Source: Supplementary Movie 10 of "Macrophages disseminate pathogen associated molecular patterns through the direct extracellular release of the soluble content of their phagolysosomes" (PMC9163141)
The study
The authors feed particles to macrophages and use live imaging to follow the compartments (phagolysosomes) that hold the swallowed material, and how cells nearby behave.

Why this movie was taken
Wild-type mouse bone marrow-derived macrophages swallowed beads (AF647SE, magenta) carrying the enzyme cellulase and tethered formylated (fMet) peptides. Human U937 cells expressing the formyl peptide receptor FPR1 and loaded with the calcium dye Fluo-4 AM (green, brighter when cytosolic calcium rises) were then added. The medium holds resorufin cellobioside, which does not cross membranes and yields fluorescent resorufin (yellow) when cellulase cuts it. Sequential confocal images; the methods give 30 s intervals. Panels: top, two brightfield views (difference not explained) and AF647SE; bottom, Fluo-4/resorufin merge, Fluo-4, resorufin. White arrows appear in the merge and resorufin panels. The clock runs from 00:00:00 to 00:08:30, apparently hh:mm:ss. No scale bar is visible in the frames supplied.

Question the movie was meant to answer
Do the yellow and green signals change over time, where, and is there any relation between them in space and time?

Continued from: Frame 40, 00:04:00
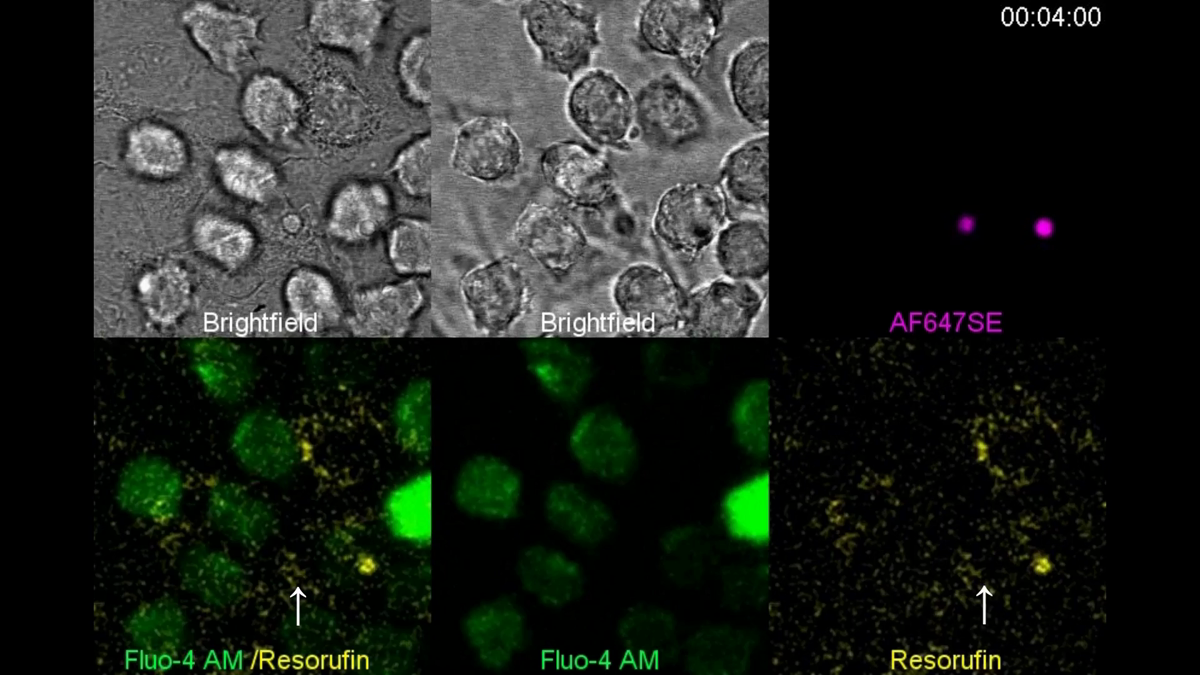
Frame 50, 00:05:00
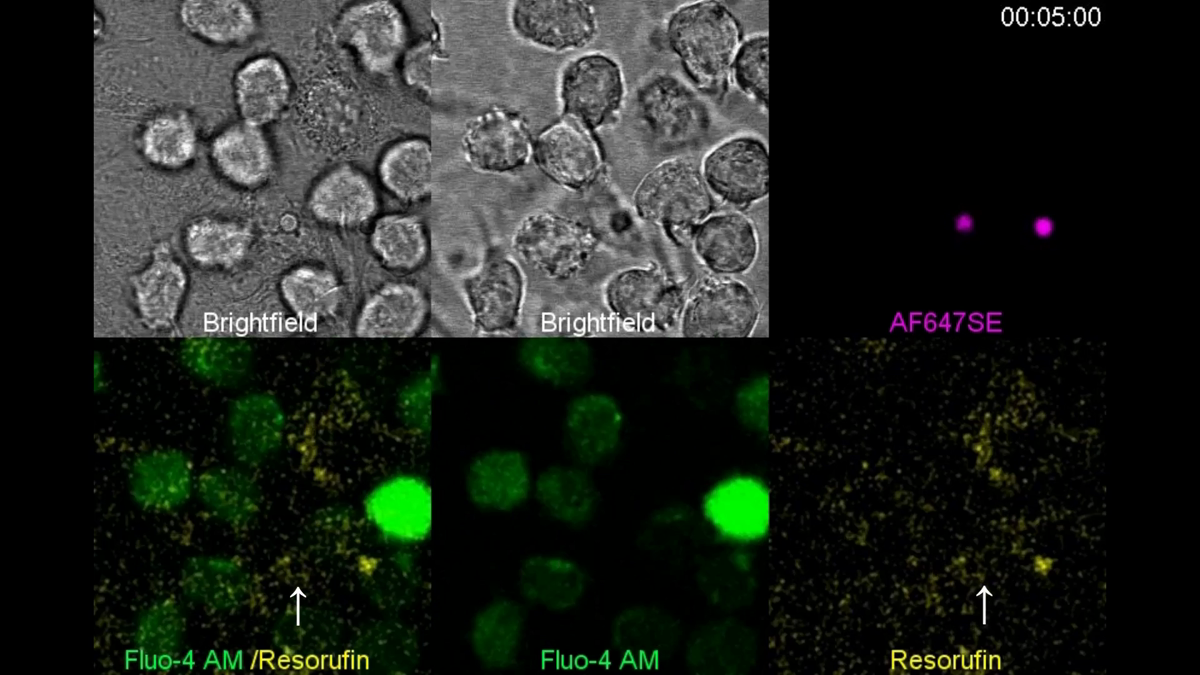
The U937 cells stay in a low-calcium state for the full minute after their shared pulse, with Fluo-4 dim and only small local spots, such as one at a cell's rim. Desensitised FPR1, partly refilled stores or loss of the cue could each explain this silence. Resorufin stays clear at the second bead but has begun to fall, losing about a third of its rise since 00:04:00 while AF647SE is steady. Product is therefore being lost at least as fast as it is made, and what remains is not enough to restart whole-cell calcium signals.

U937 cells slide past that bead while it holds its place, which suggests it is anchored in an adherent host beneath them. At the arrowed bead AF647SE dips and recovers again, and resorufin remains grain. The bright patch on the bead-free macrophage's rim breaks up and reforms elsewhere as weak signal, favouring flicker over enzyme release.

Motility continues without calcium rises: two U937 cells come into contact, one beside the arrowed bead roughens its surface, and another rounds, then elongates. The saturated cell also moves fully into view, making simple death less likely, though drift is possible.

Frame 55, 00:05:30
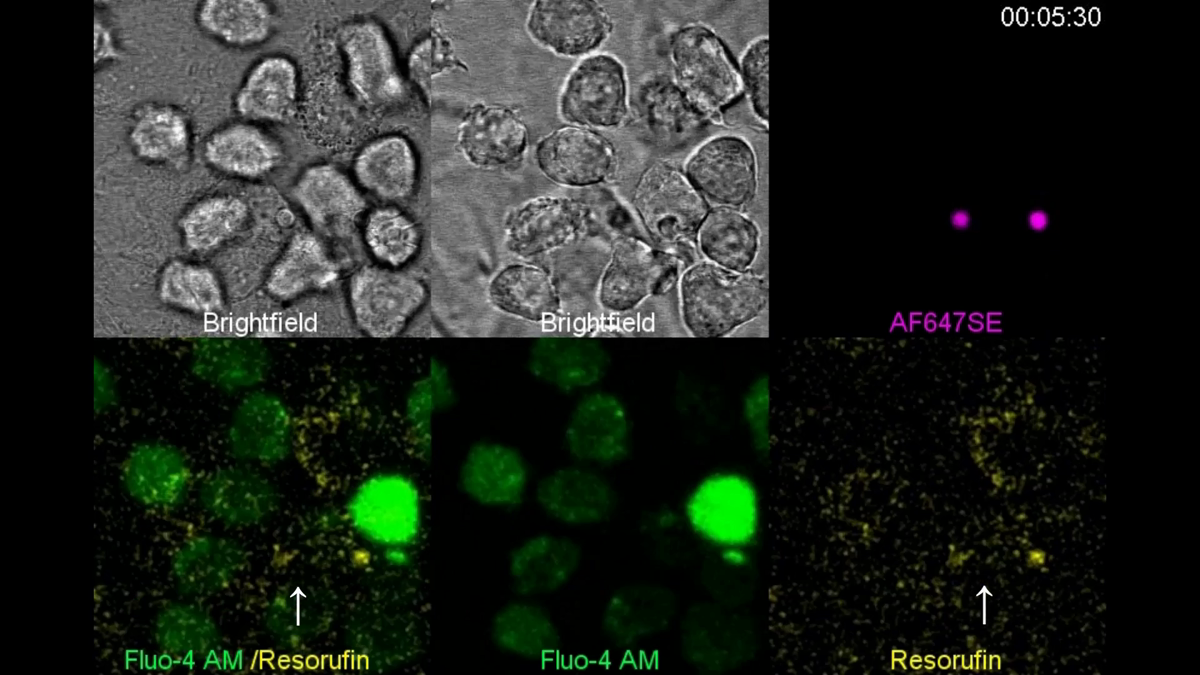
The U937 population stays at low calcium for a third interval, yet its cells keep crawling and changing shape, so this motility does not need whole-cell calcium pulses. One U937 cell beside the arrowed bead's host turns from round to angular, and another stretches along the Fluo-4-negative macrophage, probably through local actin assembly and actomyosin contraction. Their movements still share no direction toward either bead.

The saturated cell shifts farther than the beads do, so drift alone no longer explains its movement; it is probably crawling, though neighbours could be pushing it. A small, intense Fluo-4 patch sharpens where it borders the U937 cell next to it. This could be a trailing piece of the saturated cell or local calcium in its neighbour, and it has not spread.

Resorufin persists as a compact spot at the second bead, while the arrowed bead carries only a weak patch near noise. Cellulase product therefore remains localised without renewed population-wide signalling.

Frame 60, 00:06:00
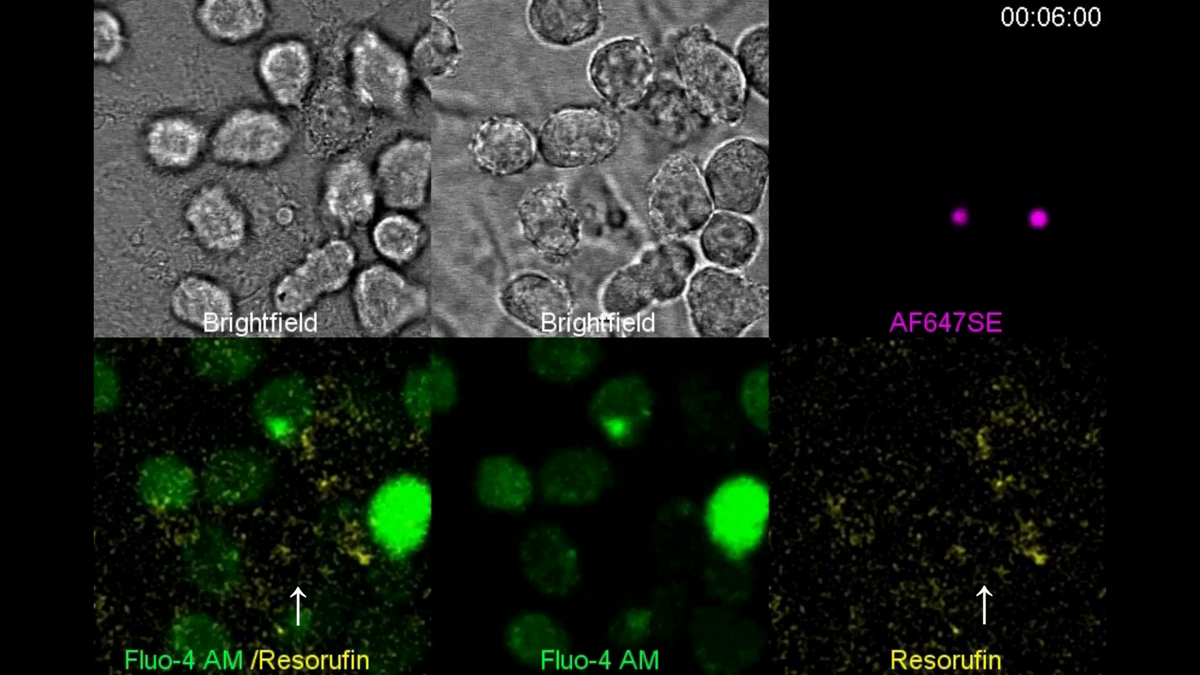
One U937 cell beside the Fluo-4-negative macrophage has raised calcium locally: an intense Fluo-4 spot fills one pole while the rest of its cytosol stays low. This could be local store release or entry restricted by buffering and pumps, or dye held in an organelle. A local spot also preceded the first lone transient, so it may be an initiation site, but no wave has spread yet. A weaker spot has appeared in the U937 cell near the arrowed bead, which has narrowed at its middle into two lobes, probably through cortical contraction.

At the second bead, resorufin has loosened from a compact spot into a broader, grainy patch while AF647SE holds steady. Product may be spreading within the host or escaping, though one noisy frame cannot show a burst; the arrowed bead remains near noise. The saturated cell has moved on with a tapered end where the small separate Fluo-4 patch lay, favouring a trailing piece over neighbour calcium.

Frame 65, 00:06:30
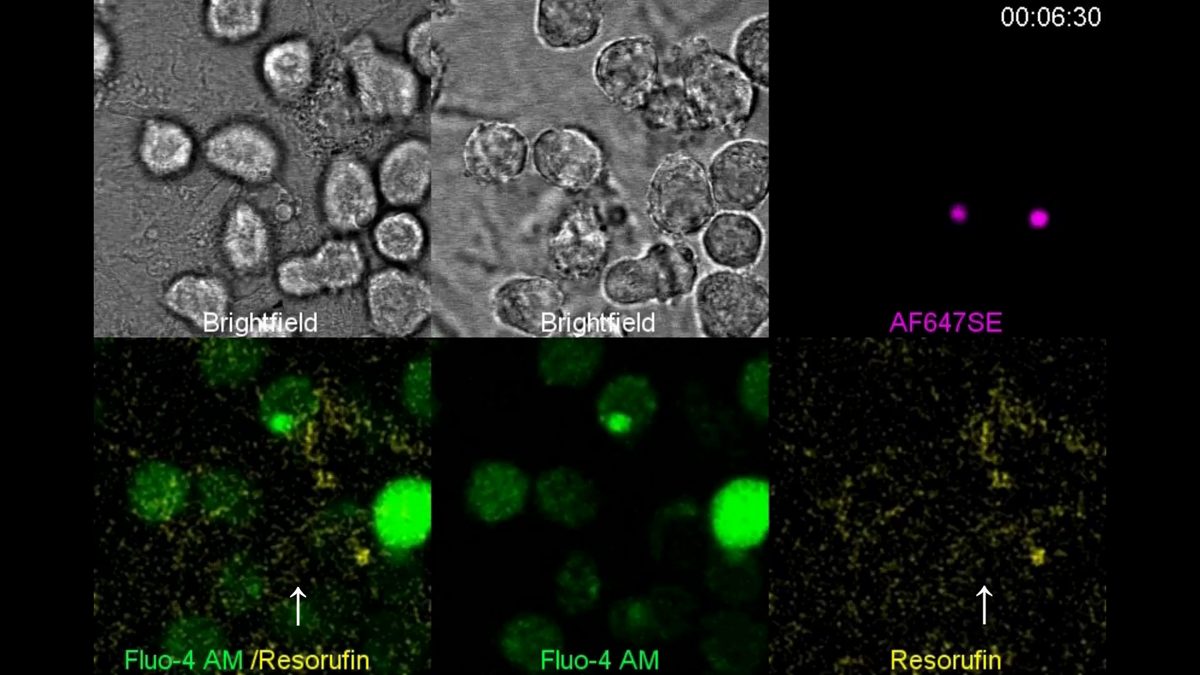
The local calcium signal in the U937 cell beside the Fluo-4-negative macrophage has not become a whole-cell pulse: its intense Fluo-4 spot still sits at one pole after 30 s, while the surrounding cytosol stays low. That persistence makes a brief calcium puff less likely and favours dye trapped in an organelle, or release held in check by buffering and pumps. The weaker spot in the two-lobed cell also persists, nearly as bright though smaller, in the lobe nearer the arrowed bead's host and without spreading. Two cells thus hold a confined signal for at least 30 s, which suits a compartment or a steady local source better than a passing release event.

At the second bead, resorufin is again a compact spot with AF647SE steady, so the broader patch at 00:06:00 was probably noise rather than escaping product. The arrowed bead still shows none above grain.

Around that bead, the macrophage host now shows a more folded margin, and the bead has shifted very slightly, suggesting membrane or cytoskeletal movement without leakage. The U937 cell alongside has narrowed and moved closer, but its Fluo-4 remains dim. Fine strands run from a neighbouring U937 cell toward the host, perhaps retraction fibres.

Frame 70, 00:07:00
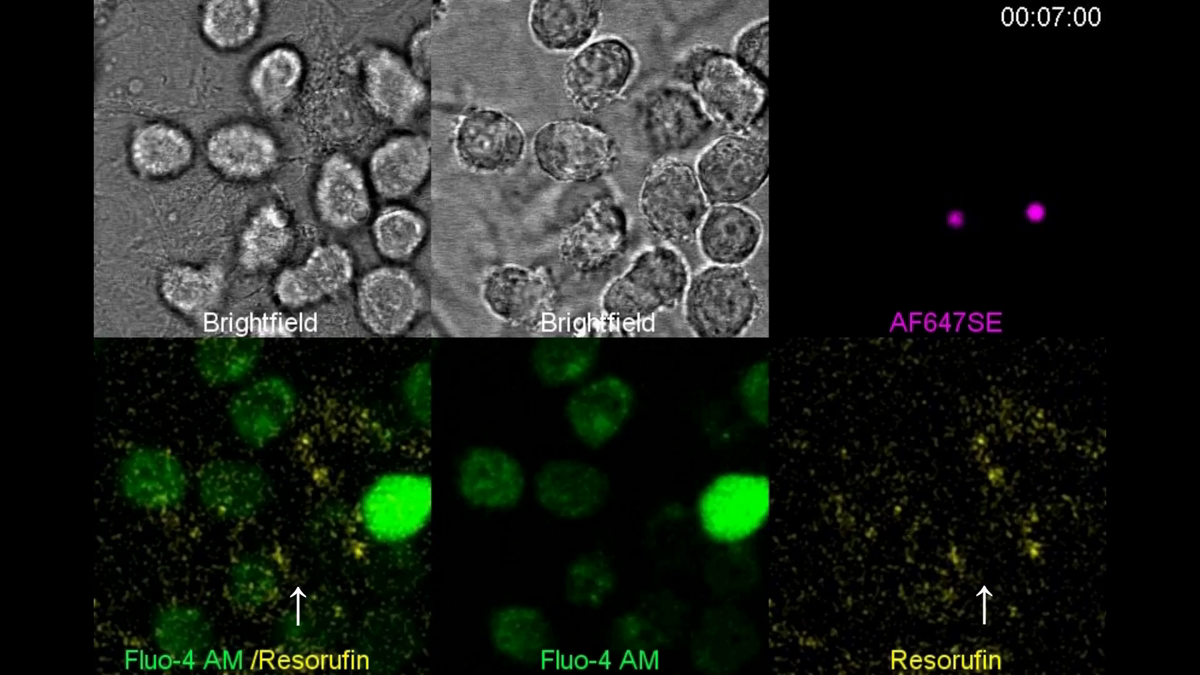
The local calcium signal in the U937 cell beside the Fluo-4-negative macrophage has ended: its polar Fluo-4 spot collapses to faint signal within 30 s, leaving the cytosol at most slightly brighter. The trapped-dye explanation I favoured is therefore weaker, and confined calcium release cleared by pumps is more plausible. The cell also moved away from the macrophage, so a dye-filled organelle leaving the focal plane remains possible.

At the arrowed bead, a small resorufin patch now stands just above the grain while AF647SE is no brighter, so cellulase there may be meeting substrate; one earlier patch faded, so this needs to persist. The second bead keeps a weaker, looser signal.

The U937 cell next to the arrowed bead has turned ragged and advanced onto its position, probably by actin-driven protrusion. The bead has shifted about a third of its width toward that cell while the second bead moved the opposite way, so the contact may be pulling on it or on its host. The cell's Fluo-4 stays dim. This is the one cell that did not respond in the shared pulse, so its silence may reflect poor sensitivity and says little about whether peptide is present.

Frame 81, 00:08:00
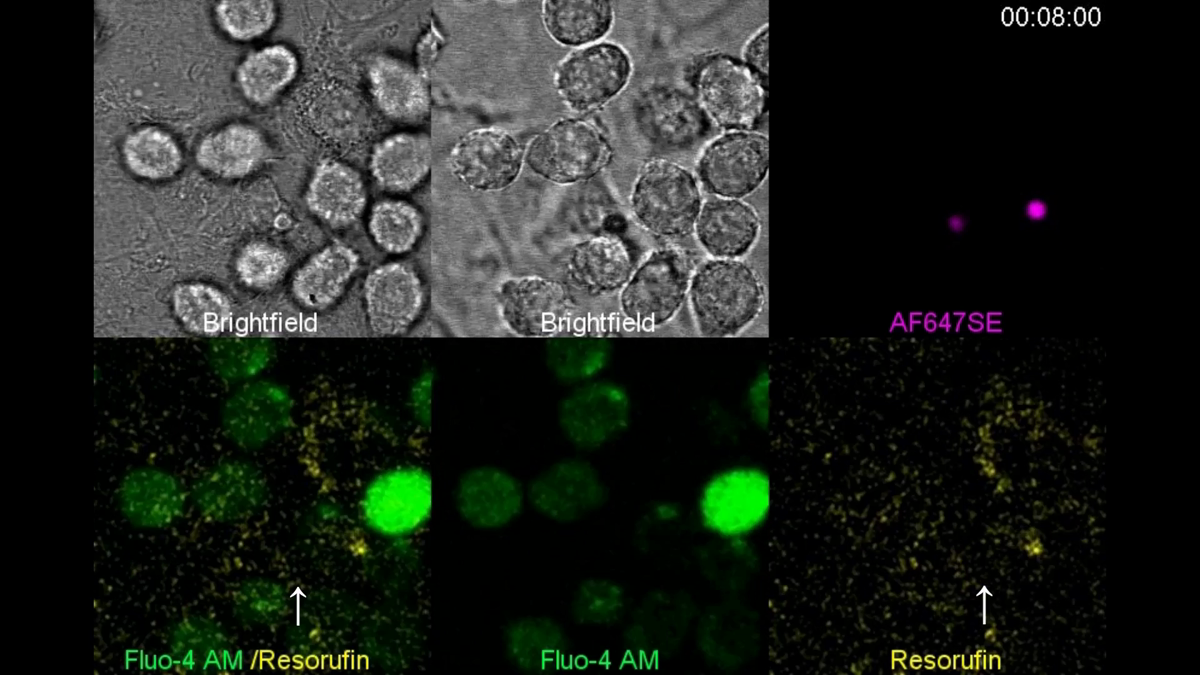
The U937 cell that had advanced onto the arrowed bead has now left it: it contracts into a blocky shape by 00:07:30, then rounds up and pulls away by 00:08:00. The bead stays almost in place, exposed in brightfield, so its macrophage host probably still anchors it. The approach brought no capture of the bead, which argues against lasting attraction to it. It brought no whole-cell calcium pulse either, but this cell also stayed silent in the shared pulse, so it is a weak test for peptide.

The small resorufin patch at that bead holds at 00:07:30 and is lost in grain by 00:08:00. AF647SE dims sharply at that moment, so a vertical shift may explain the loss, and cellulase meeting substrate remains unproven. At the second bead, resorufin tightens again, so the looser signal at 00:07:00 was probably noise.

Calcium stays local. A small Fluo-4 spot grows in the dim U937 cell bordering the second bead, and a rim spot returns in the cell beside the Fluo-4-negative macrophage. This recurrence fits repeated confined release, though dye-filled organelles moving through focus could look similar.

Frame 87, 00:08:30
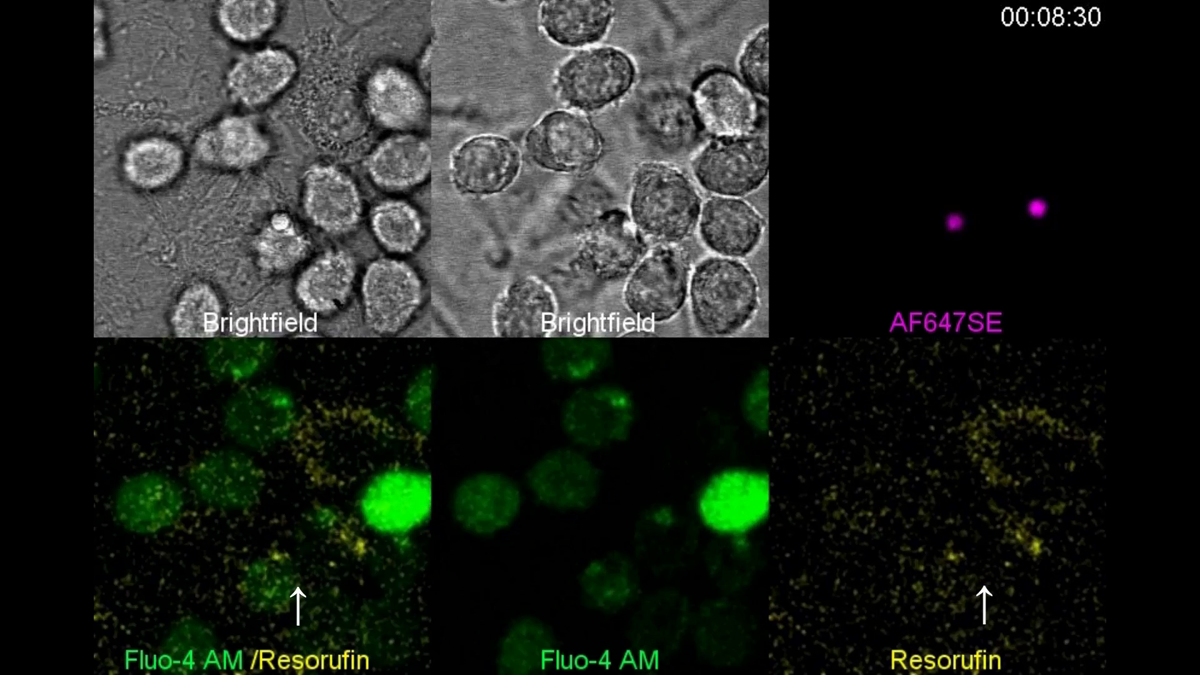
The U937 cell that had pulled away from the arrowed bead has turned back onto it within 30 s, changing from a smooth, rounded body to a ragged one with short spikes, probably by renewed actin protrusion. This return weakens my reading that its departure argued against lasting attraction, although random probing is still possible. The bead now sits at the cell's edge, barely displaced, so contact is clear but uptake is not.

AF647SE recovers at this bead and a small resorufin patch reappears with it. Better focus could explain both, so intermittent cellulase contact with substrate remains unproven. At the second bead, resorufin remains above its level before the shared pulse but is now weak, with about a quarter of its peak rise left, drawn out into a short streak that may be noise. Slow loss of product made earlier fits this better than continued strong cellulase activity.

No whole-cell calcium pulse accompanies any of this, though the cell touching the arrowed bead never responded to the shared cue either; only the rim spot beside the Fluo-4-negative macrophage brightens. The movie ends with one shared pulse that coincided with resorufin's rise at the second bead, but no repeated coupling.

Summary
Mouse macrophages hold cellulase- and fMet-bearing beads in phagolysosomes, where proteases could free peptides. Resorufin reports cellulase meeting its membrane-impermeant substrate, and Fluo-4 reports calcium in the surrounding FPR1-expressing U937 cells, where FPR1 normally releases stored calcium.

Early on, the beads show only faint, fluctuating resorufin, and one U937 cell distant from both beads fires a lone calcium pulse at 00:00:30. At 00:03:00 resorufin doubles at the second, unarrowed bead, and seven of eleven U937 cells that can be followed raise Fluo-4 about three- to fivefold, including both cells that border that bead. Three more join at 00:03:30, one never responds, and the measurable responders all fall by 00:04:00. Resorufin at that bead peaks at 00:03:30–00:04:00, then declines to between a quarter and a half of its peak rise over the last 90 s. No second shared pulse follows. Desensitised FPR1, store depletion or loss of the cue could explain this.

U937 cells crawl and change shape throughout, without consistent movement toward either bead. The one non-responder reaches the arrowed bead at 00:07:00, leaves, and touches it again at 00:08:30. That bead's resorufin stays near noise and mostly follows its AF647SE signal, so much of its fluctuation is probably focus.

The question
Largely yes. Both signals change. Resorufin rises locally at the second bead between 00:02:30 and 00:03:00 with steady AF647SE, then slowly decays. Fluo-4 rises across the U937 cells at 00:03:00–00:03:30 and falls by 00:04:00. Their onsets coincide within one 30 s interval, which fits a phagolysosome opening briefly to the medium (the authors' eructophagy) and releasing peptide that activates FPR1. In space, the three cells nearest that bead all respond at once, as a source there would predict, but two cells about four diameters away fire just as early while nearer ones lag, so there is no simple ranking by distance. With one coincidence, an earlier lone pulse and no peptide-free or FPR1-negative control here, order and cause remain unproven.

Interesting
First, resorufin outlasts the calcium pulse by more than four minutes but declines throughout. This fits product made in a brief opening and slowly lost after resealing; slow substrate entry or delivery of endocytosed substrate is also possible. In another movie of the study, a β-glucosidase bead lights up for two or three 3-minute images, goes dark and, in one case, lights again. Confidence: moderate for the decline, low for mechanism. Bleaching the spot, washing out substrate and adding a size-matched inert tracer would help separate these.

Second, one U937 cell beside the arrowed bead's host stays at its own baseline while cells both nearer to and farther from the second bead respond, and it stays silent when it later touches the arrowed bead. Low receptor level or refractoriness could explain this. Confidence: moderate for the difference, low for the cause. Tagged FPR1, a ratiometric calcium sensor and a uniform fMet pulse followed by ionomycin could test it.

Third, some U937 cells show Fluo-4 spots that stay local, notably an intense one beside the Fluo-4-negative macrophage at 00:06:00–00:06:30. They may be confined store release or dye in organelles. Confidence: low. Faster z-stacks, organelle markers, calcium chelation and IP3-receptor inhibition would distinguish them.

